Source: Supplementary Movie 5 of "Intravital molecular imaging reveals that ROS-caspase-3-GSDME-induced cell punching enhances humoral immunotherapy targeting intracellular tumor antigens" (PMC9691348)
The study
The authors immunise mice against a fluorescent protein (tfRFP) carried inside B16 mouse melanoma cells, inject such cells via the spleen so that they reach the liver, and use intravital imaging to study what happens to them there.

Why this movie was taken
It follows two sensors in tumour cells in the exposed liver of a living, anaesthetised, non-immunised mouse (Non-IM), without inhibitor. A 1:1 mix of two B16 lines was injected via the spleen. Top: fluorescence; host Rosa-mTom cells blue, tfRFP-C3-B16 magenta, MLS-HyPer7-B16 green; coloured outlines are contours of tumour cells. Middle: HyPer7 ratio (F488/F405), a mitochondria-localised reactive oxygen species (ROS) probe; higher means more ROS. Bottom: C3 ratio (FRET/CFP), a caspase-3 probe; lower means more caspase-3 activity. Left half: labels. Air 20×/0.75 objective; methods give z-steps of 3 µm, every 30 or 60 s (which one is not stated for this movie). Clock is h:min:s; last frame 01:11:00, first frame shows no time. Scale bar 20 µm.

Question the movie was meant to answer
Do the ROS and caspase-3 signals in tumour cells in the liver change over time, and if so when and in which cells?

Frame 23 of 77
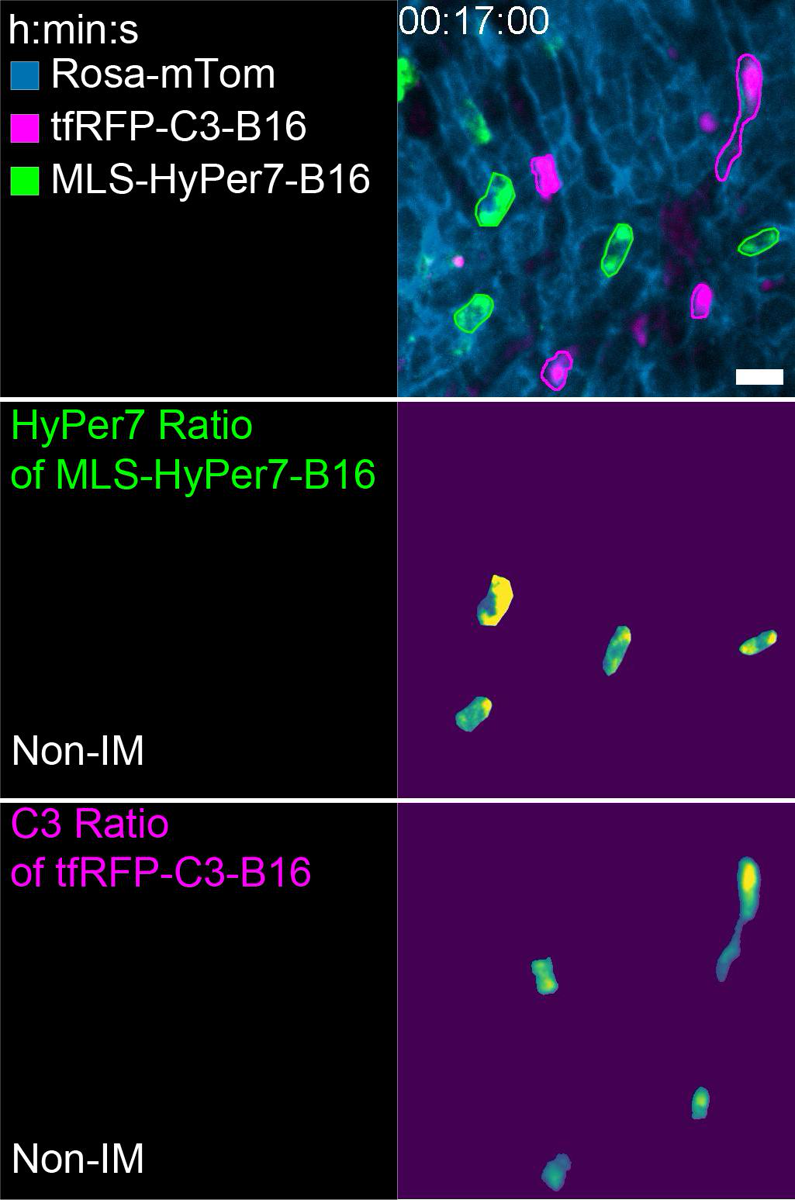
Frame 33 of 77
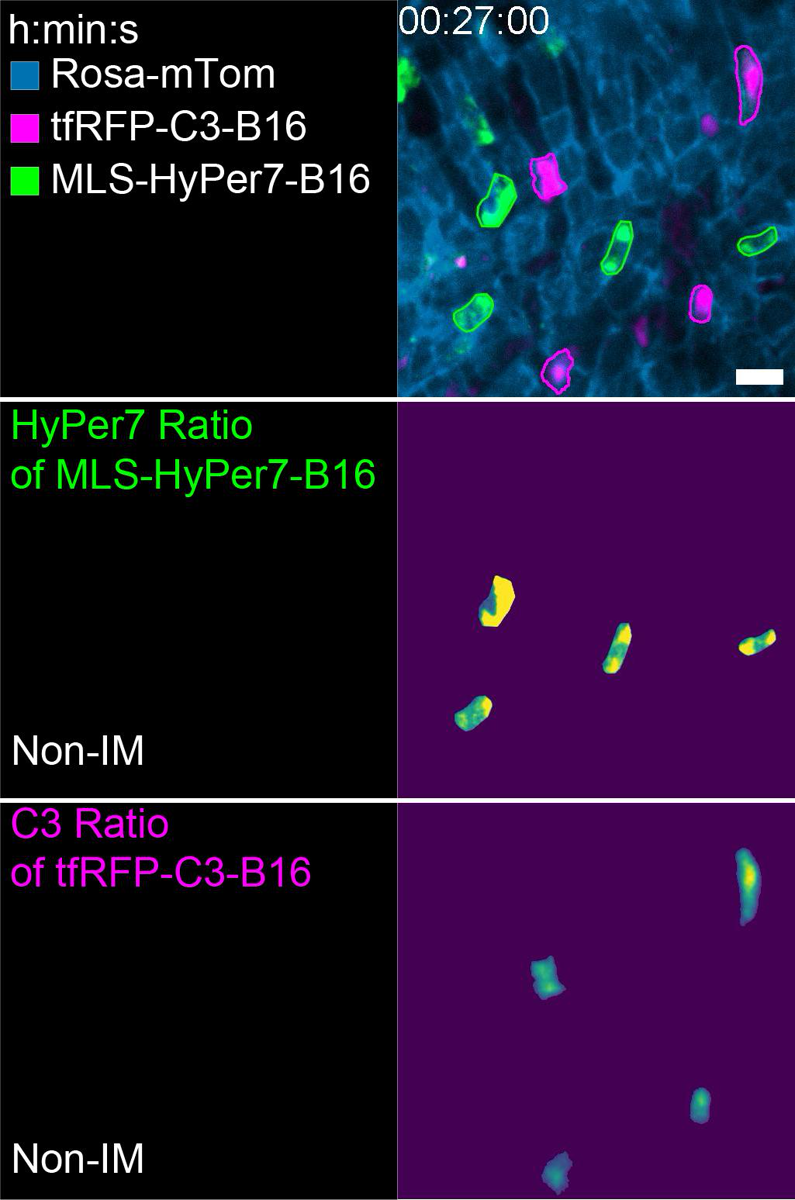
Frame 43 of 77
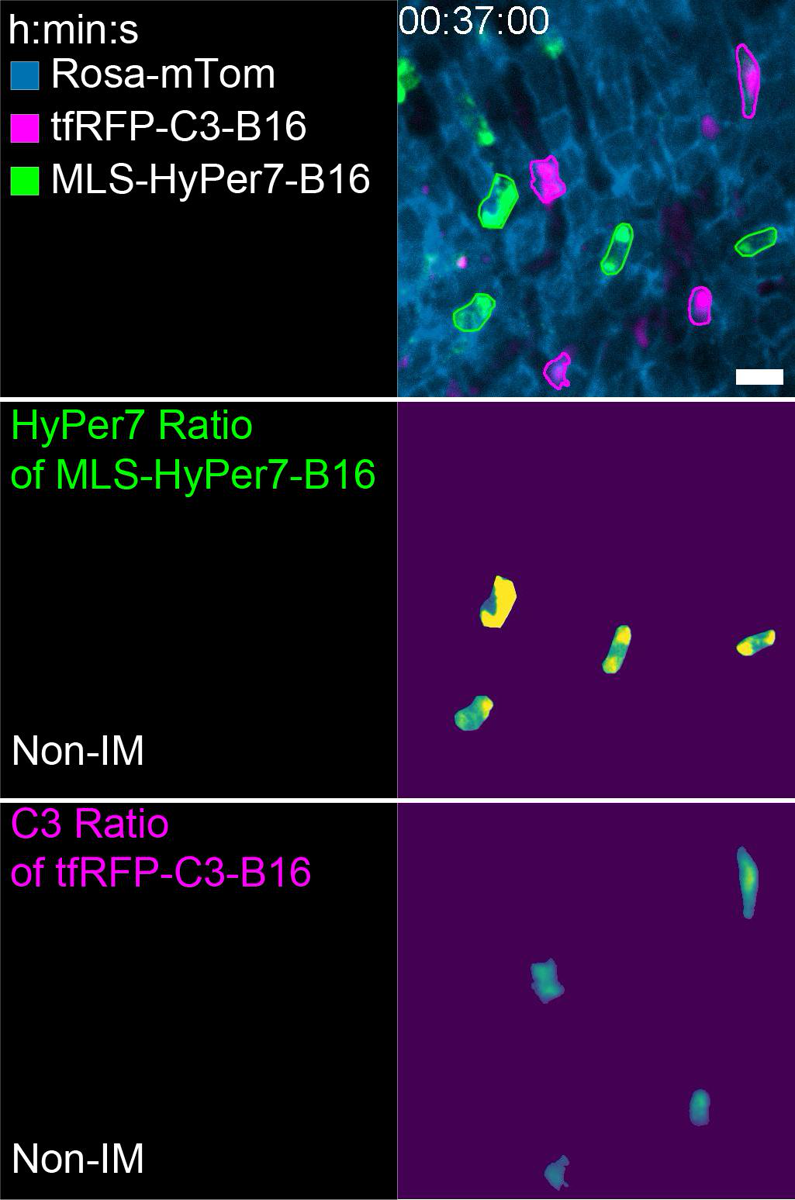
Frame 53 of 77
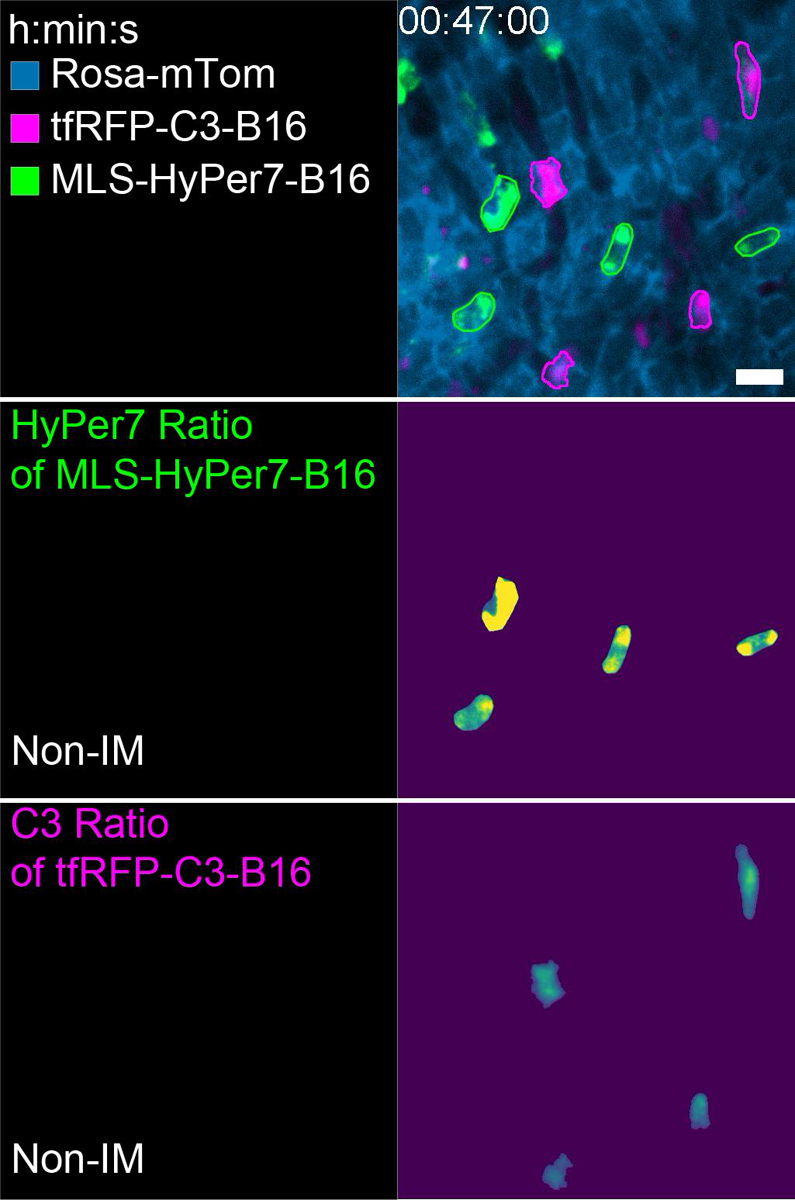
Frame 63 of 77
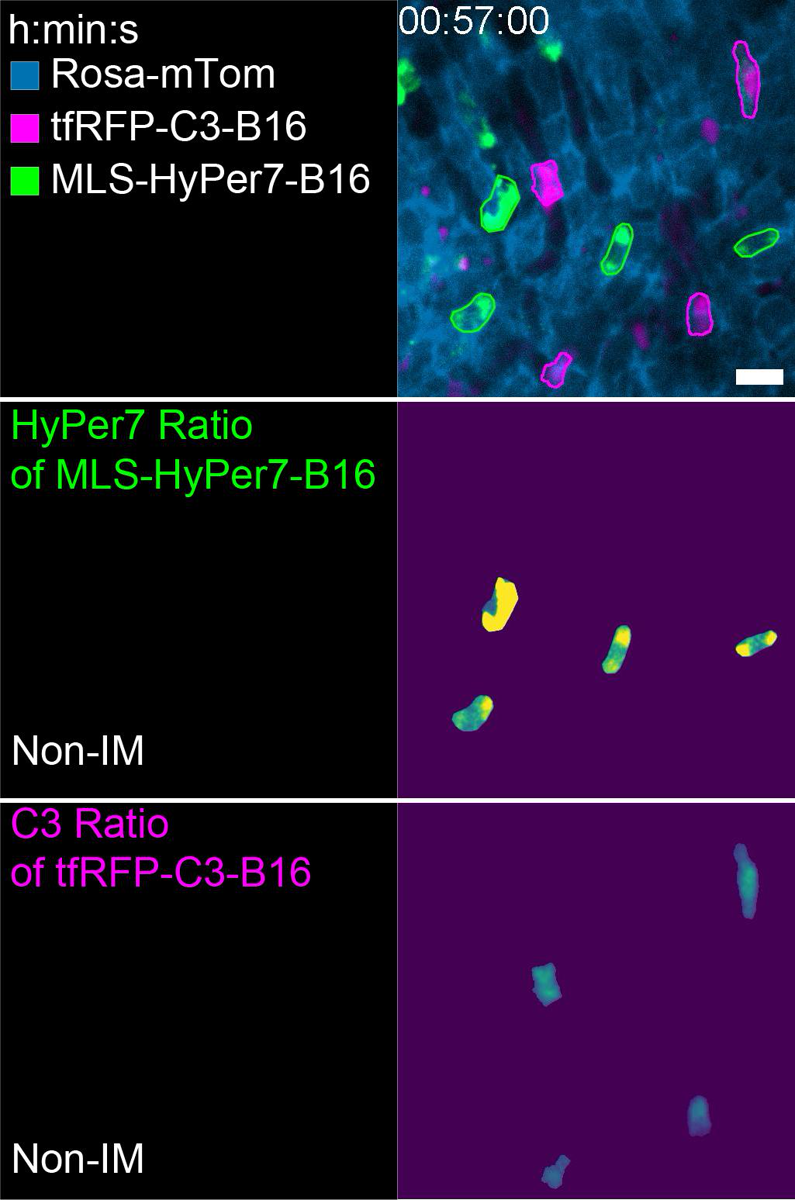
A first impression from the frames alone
The C3 ratio falls slowly in every C3 cell after the HyPer7 rise has begun in neighbours, without apoptotic breakup. Seen: the C3 ratio is intermediate to high until about frame 22, then sinks in all four cells and flattens late, while no outlined cell fragments. HyPer7 cells are already rising by about frame 12. Inference: a shared stimulus such as oxidative stress could raise mitochondrial ROS first and weakly activate caspase-3 later, even in a mouse without prior immunity. A near-synchronous start in separate cells is also what acceptor bleaching would give, though the decline differs between the compact, largest and lower-right cells.

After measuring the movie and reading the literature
Slow caspase-sensor decline follows oxidant rise, already published
In melanoma cells newly lodged in a mouse liver, the caspase-3 sensor ratio falls slowly in four of four measured cells, in three of them clearly after neighbouring cells begin an oxidant rise; the source paper already plots and explains this, but bleaching was not separated from real caspase activity.

First, what could not be tested. The movie holds no separate FRET and CFP traces, and I found no uncleavable probe, caspase inhibitor or light-dose control in the paper. The cause of the fall is therefore open.

Tumour cells lodging in liver sinusoids face shear and oxidative stress. The movie asks whether oxidant and caspase-3 sensors respond in the first hour in an unimmunised mouse. They do. The C3 ratio falls in four of four cells: core medians 0.70 to 0.45, 0.48 to 0.27, 0.66 to 0.29 and 0.68 to 0.38 on the colour scale. Three start at frames 18-25, about 12-19 minutes; the fourth moves and stretches, and its start depends on the fit (frame 8 to 37). HyPer7 rises in four of four neighbours from frames 6-15. Oxidant rise therefore comes first for three of four C3 cells, but is still under way when they begin to fall. None of the four is seen to fragment. The colour scale exaggerates size: the paper's pooled fall is about 18%.

Is it caspase-3? For: the ratio falls in 32 of 32 tfRFP-brightness bins over four cells, and C3 onset precedes tfRFP dimming in three of four. Pooled NAC curves are delayed and smaller. The group's earlier paper, with the same probe and tissue, states that living cells keep high FRET for about two hours. Against: tfRFP dims in four of four cells, by 11-52%, in step with the ratio; three unoutlined spots and host membranes dim too; dim pixels have lower ratios. In the NAC movie three of four cells still fall, later but not clearly less, and early values are clipped. Unequal bleaching is a known source of false FRET change. Imaging begins before cells arrive, so light-made oxidants are not excluded, and NAC would blunt those as well (inference). I put true cleavage as main cause at about 50%.

None of this is new. Figure 4B-C plots the same sequence, using these cells, and the text attributes it to ROS-induced 'slight' caspase-3 activation in non-immunised mice. ROS-caspase-3-GSDME signalling was known in cultured melanoma. What remains is the unplotted tfRFP dimming. Gasdermin leakage could cause it, but bleaching or focus fits at least as well, and Figure 6E marks release from unmodified cells as not significant.

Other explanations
1. Preferential acceptor bleaching or other photochemistry as main cause (about 20%). For: slow flattening fall, other fluorophores dim 18-33%, unequal bleaching gives false FRET changes (PMC5607329). Against: plateau before decline in 3 of 4 cells (early refocusing could mask an immediate fall); 1 of 4 NAC cells flat, but that cell is dim and changes focus (tfRFP index 22->69), so it is a weak control; the clipped NAC cells could hide a fall.
2. Ratio depending on signal level (background, autofluorescence, focus, probe loss) as main cause (about 20%). For: within-cell correlation of ratio with tfRFP 0.36-0.74, zero-lag link, NAC cell 2 losing 79% of tfRFP as its ratio fell 39%, both fitted from f52. Against: 32 of 32 matched bins fall. tfRFP is only a proxy for C3 level, so this does not exclude loss of C3 signal itself.
3. Acceptor quenching by acid or other stress chemistry (about 10%): untested here; YFP acceptors are known to be pH-prone.
4. Light-made ROS driving both sensors: imaging starts before cells arrive, so time since arrival equals time lit; NAC would also blunt it. Compatible with true caspase activity, so it is a rival cause of the ROS and not of the cleavage.

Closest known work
Nearest: PMC9691348 (source, opened): same cells, order and interpretation. Left over: only per-cell onsets and the accompanying tfRFP dimming, neither plotted there.
PMC7681101 (opened, passages): same C3 probe, B16, liver and filters; FRET loss during CTL killing over about 20 min in most cells, up to 1 h in some; living cells keep high FRET. Differs: CTL attack in established metastases.
PMC6274649 (opened, passages): ROS-Tom20-Bax-caspase-3-GSDME pyroptosis in human melanoma, NAC blocks caspase cleavage; culture, hours, CCCP and iron.
PMC5607329 (opened, passages): unequal bleaching gives false FRET changes; method caveat.
PMC3121597, PMC3103529: seen in search only; FRET caspase sensors in cultured cells.

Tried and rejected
Edge or outline effect: core medians fall in 4 of 4. tfRFP brightness alone: insufficient, 32 of 32 bins fall. Synchronous start: three cells f18-25, fourth not determinable; my earlier f31 value for it depended on the fit window. Clear lag between ratio and tfRFP: cross-correlation finds none, breakpoint fits put C3 first in 3 of 4; clipping limits both. NAC movie as bleaching control: fails, clipping and one dim refocusing cell. My earlier statement that Movie 6 falls less was withdrawn: later yes, smaller not clearly. Movies 3 and 4 as tfRFP bleaching controls: display looks saturated. The a check tracker split cells by frame parity and was replaced.

